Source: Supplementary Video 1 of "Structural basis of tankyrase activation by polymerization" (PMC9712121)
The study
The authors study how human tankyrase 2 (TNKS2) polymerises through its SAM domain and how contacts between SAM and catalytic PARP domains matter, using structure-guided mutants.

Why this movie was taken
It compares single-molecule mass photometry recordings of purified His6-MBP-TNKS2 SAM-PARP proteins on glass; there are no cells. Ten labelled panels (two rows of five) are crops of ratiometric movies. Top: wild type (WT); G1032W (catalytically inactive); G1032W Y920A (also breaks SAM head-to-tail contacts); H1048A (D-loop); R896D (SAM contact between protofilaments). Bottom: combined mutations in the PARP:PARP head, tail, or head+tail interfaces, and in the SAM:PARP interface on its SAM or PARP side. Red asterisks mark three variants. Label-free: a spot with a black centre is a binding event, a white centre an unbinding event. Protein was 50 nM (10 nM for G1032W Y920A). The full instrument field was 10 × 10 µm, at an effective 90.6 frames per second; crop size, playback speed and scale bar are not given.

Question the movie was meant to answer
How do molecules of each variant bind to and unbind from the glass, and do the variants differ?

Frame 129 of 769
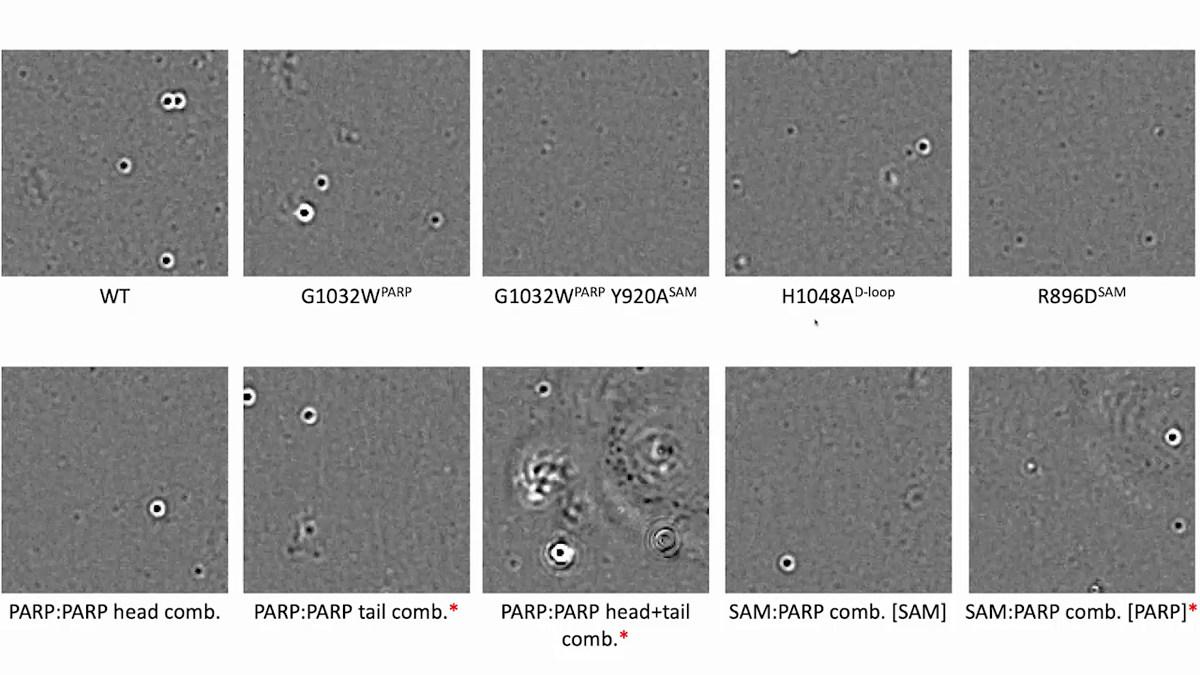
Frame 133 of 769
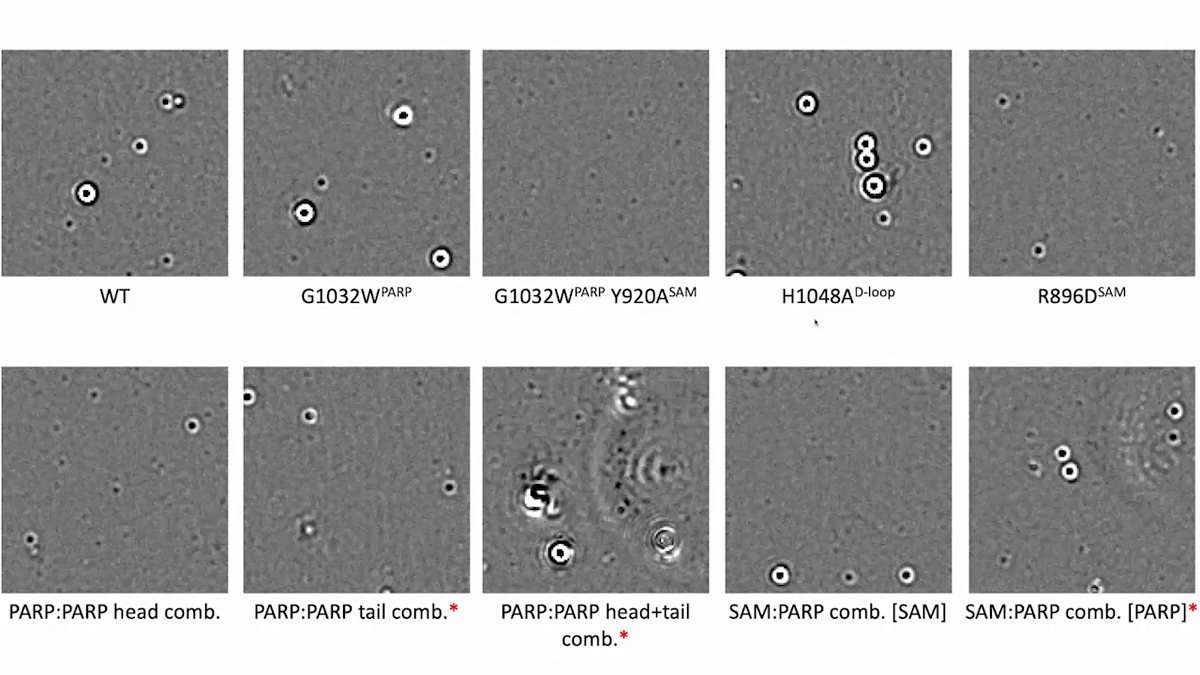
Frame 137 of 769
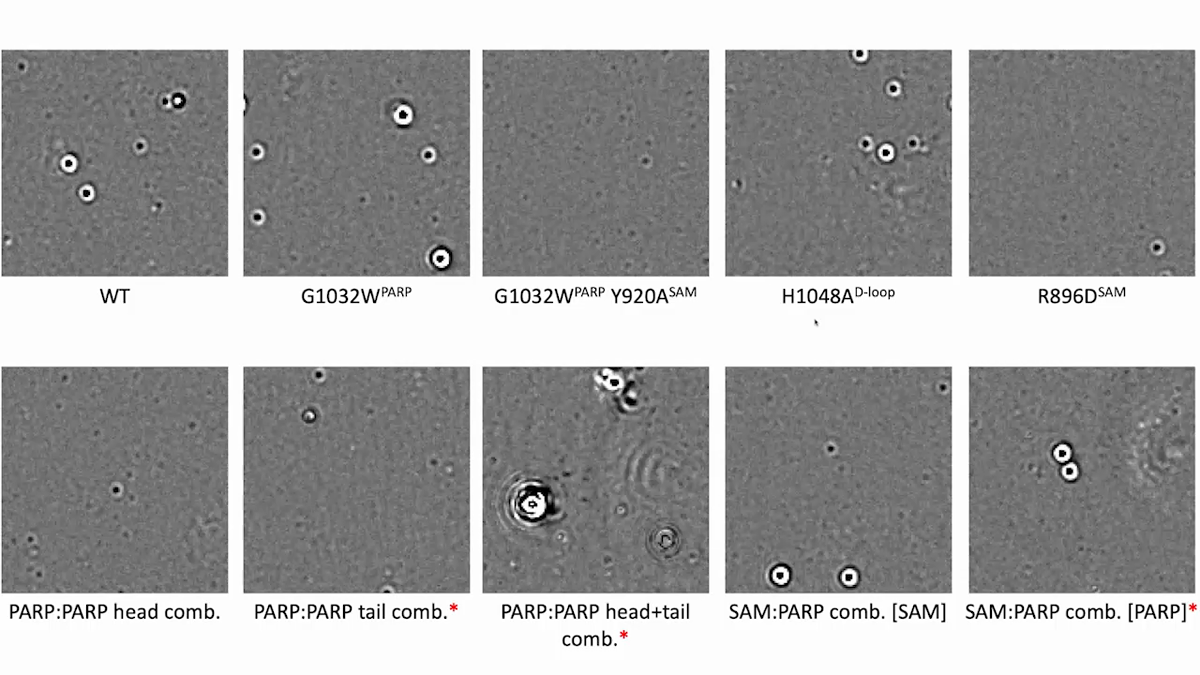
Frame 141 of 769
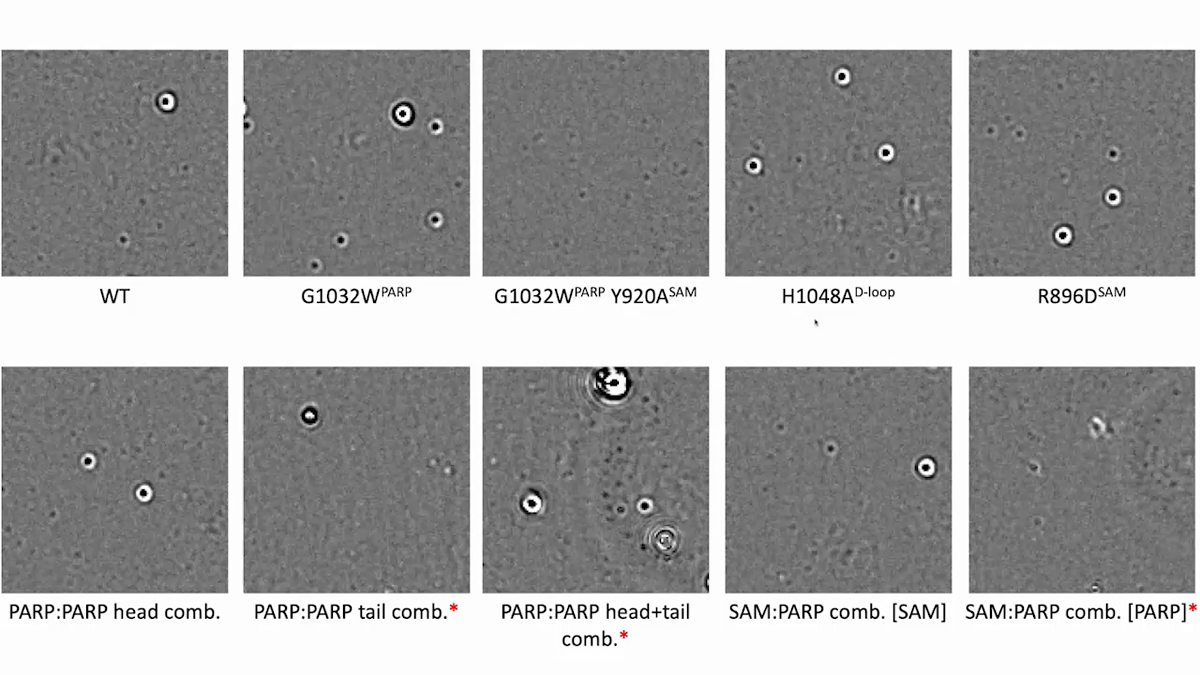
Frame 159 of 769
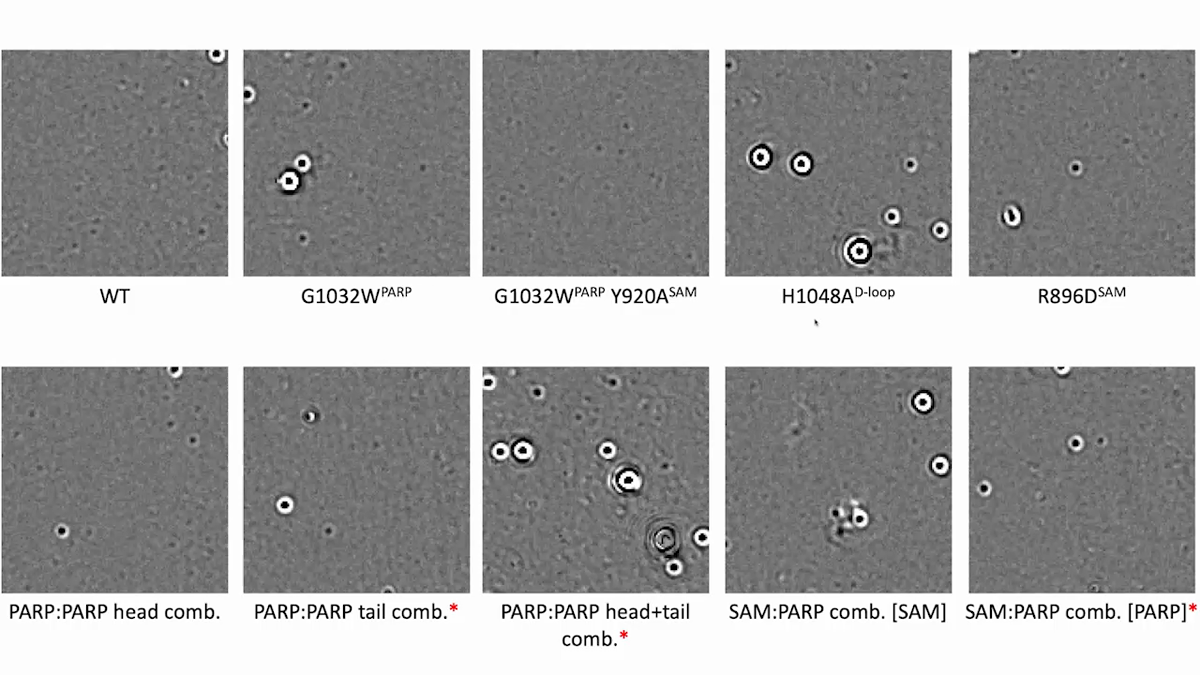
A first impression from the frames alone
A moving aggregate may reveal molecules already bound to the glass. Frames: many small dark spots near a large rippled object weaken, return and re-emerge together in an arc (129-141), then are gone at 154. Established: motionless bound molecules normally cancel in ratiometric images, and interferometric contrast depends on the local reference field. Inference: light scattered by the moving aggregate changes the local field, so molecules already bound no longer cancel. If so, this is an accidental readout of the hidden bound population and a source of false binding and unbinding calls in samples containing large particles. A shower of real landings shed by the aggregate is the alternative.

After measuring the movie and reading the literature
Fixed spots flicker near passing protein clumps
In one panel, a fixed set of tiny spots on the glass faded and then darkened again while large rippled objects passed, which can look like molecules leaving and landing, but the spots do not match the molecules seen landing earlier and may be the glass's own texture.

Two tests this claim needs could not be run: there is no undivided image and no clump-containing clip without protein. A third, whether each spot's sign follows the local fringe, gave only weak agreement between neighbours (at most 0.32). What follows is one event in one panel.

Mass photometry sees a protein land as a step in reflected light; dividing later frames by earlier ones cancels whatever stays put. In the sticky PARP:PARP head+tail mutant an arc of dark spots appears beside large rippled objects. It is real, and a white arc at the same places precedes it in frames 113-125. Sixteen sites chosen from frame 121 alone were white in 16 of 16 at frame 123 and dark in 12 to 16 of 16 at frames 129, 133 and 139-145; none of 122 displaced site sets matched these means. A landing is over within about 8 frames here, so these are separate views. The mean excursion is undone: 22.8, 57.2, 17.5 before, at peak and after. The same sites responded in 4 of 8 other textured episodes, and did not in 4 of 8.

This fits fixed structure that briefly stops cancelling, and not a shower of new landings. That the cause is scattered light is inferred. A clump lifting a sticky layer, or true unbinding and rebinding, remains possible: unbinding-like events were enriched at the sites earlier (9 of 38 against 2.4 expected), and the summed signal had drifted before the event. Other results also count against a tidy account: the sites were silent at frame 125, a reversal at 137 was not confirmed, and a quiet frame had skewed brightness too.

The idea that the spots are bound molecules is not supported. Landings seen before frame 107 do not reappear in the arcs (correlation -0.03 and -0.02; control 0.25, null SD 0.06), with one weak exception at 125. No site of 38 lay within 2.5 px of an earlier landing, where 2.3 were expected. The test is small, about 14 landings, some perhaps gone. Protein bound before the clip is possible; cover-glass texture, known to dominate raw images, is at least as likely.

The paper blames sticking and possible aggregation for poor data from three starred variants and does not, where read, describe this effect. The nearest paper opened, PMC12875028, has hidden glass background and false detections, but not, in the passages read, a clump unmasking it. No other panel gave a clean repeat, and control panels also produced hits. I treat it as an imaging artefact: in this panel, grouped white-then-dark spots near clumps should not be counted as unbinding and binding.

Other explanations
1) Shower of real landings shed by the clump: predicts new sites and a lasting step. Against: the same sites were white at 119-123, responded at 67-91, and the mean change is reversed. About 0.03. 2) Real leaving and rebinding at the same sites, or a clump lifting a sticky bound layer. For: unbinding-like events before frame 107 are enriched at the sites (9 of 38 within 2.5 px against 2.4 +/- 1.5), and dark events after 160 are enriched at the tightest radius (11 against 4.4 +/- 1.9), not at 3.5 px (17 against 14.7); the summed signal also drifted before the event. Against: 4 of 10 early white events fall in frame 69, inside a textured episode; later ones bunch at 361, 417-425 and 609-617; ordinary landings in this panel are rarely followed by unbinding at the same pixel (4.5% against 3.3% null). Not excluded, about 0.10. 3) Spots are internal texture of the clump: positions stay fixed while rippled objects move. About 0.015. 4) Noise, compression or whole-field drift: correlation is 4.4 to 6.5 null SD in the key frames and the pattern is local. Below 0.01.

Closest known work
Nearest, PMC12875028 (opened, passages): raw mass photometry images are dominated by cover-glass roughness that ratiometric division removes, and false or imperfect landings are classified. Same: hidden fixed background and spurious detections. Left as possibly new: a passing clump unmasking that fixed background as a white-then-dark group. PMC11342371 (opened, passages): diffusing species near the surface raise background and cost precision; not fixed sites reappearing. PMC12371884 (opened, passages): glass-roughness signal is largely coherent speckle, parasitic interference degrades wide-field images; no moving-particle cross-talk in the passages read. PMC12100722 (opened, passages): contrast depends on reference amplitude and phase, rotating illumination averages glass speckle; deliberate, not accidental. PMC8490153 (opened; search words matched nothing, so not informative).

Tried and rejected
Matching arc sites to earlier landings: 0 of 38 within 2.5 px, 3 of 38 within 3.5 px (null 4.0), with one weak positive at frame 125. Individual unbinding events: enriched, partly from the passes themselves. Panel-wide searches: hits also in control panels. Sign against fringe: weak or absent. Collective reversal at 137: seen with dark-defined sites, not with 121-defined sites, so dropped. Skew as proof of dark particles: frame 301 also skewed, so downgraded. Absolute sizes not claimed. Ten literature searches found no direct description; only open papers are indexed.

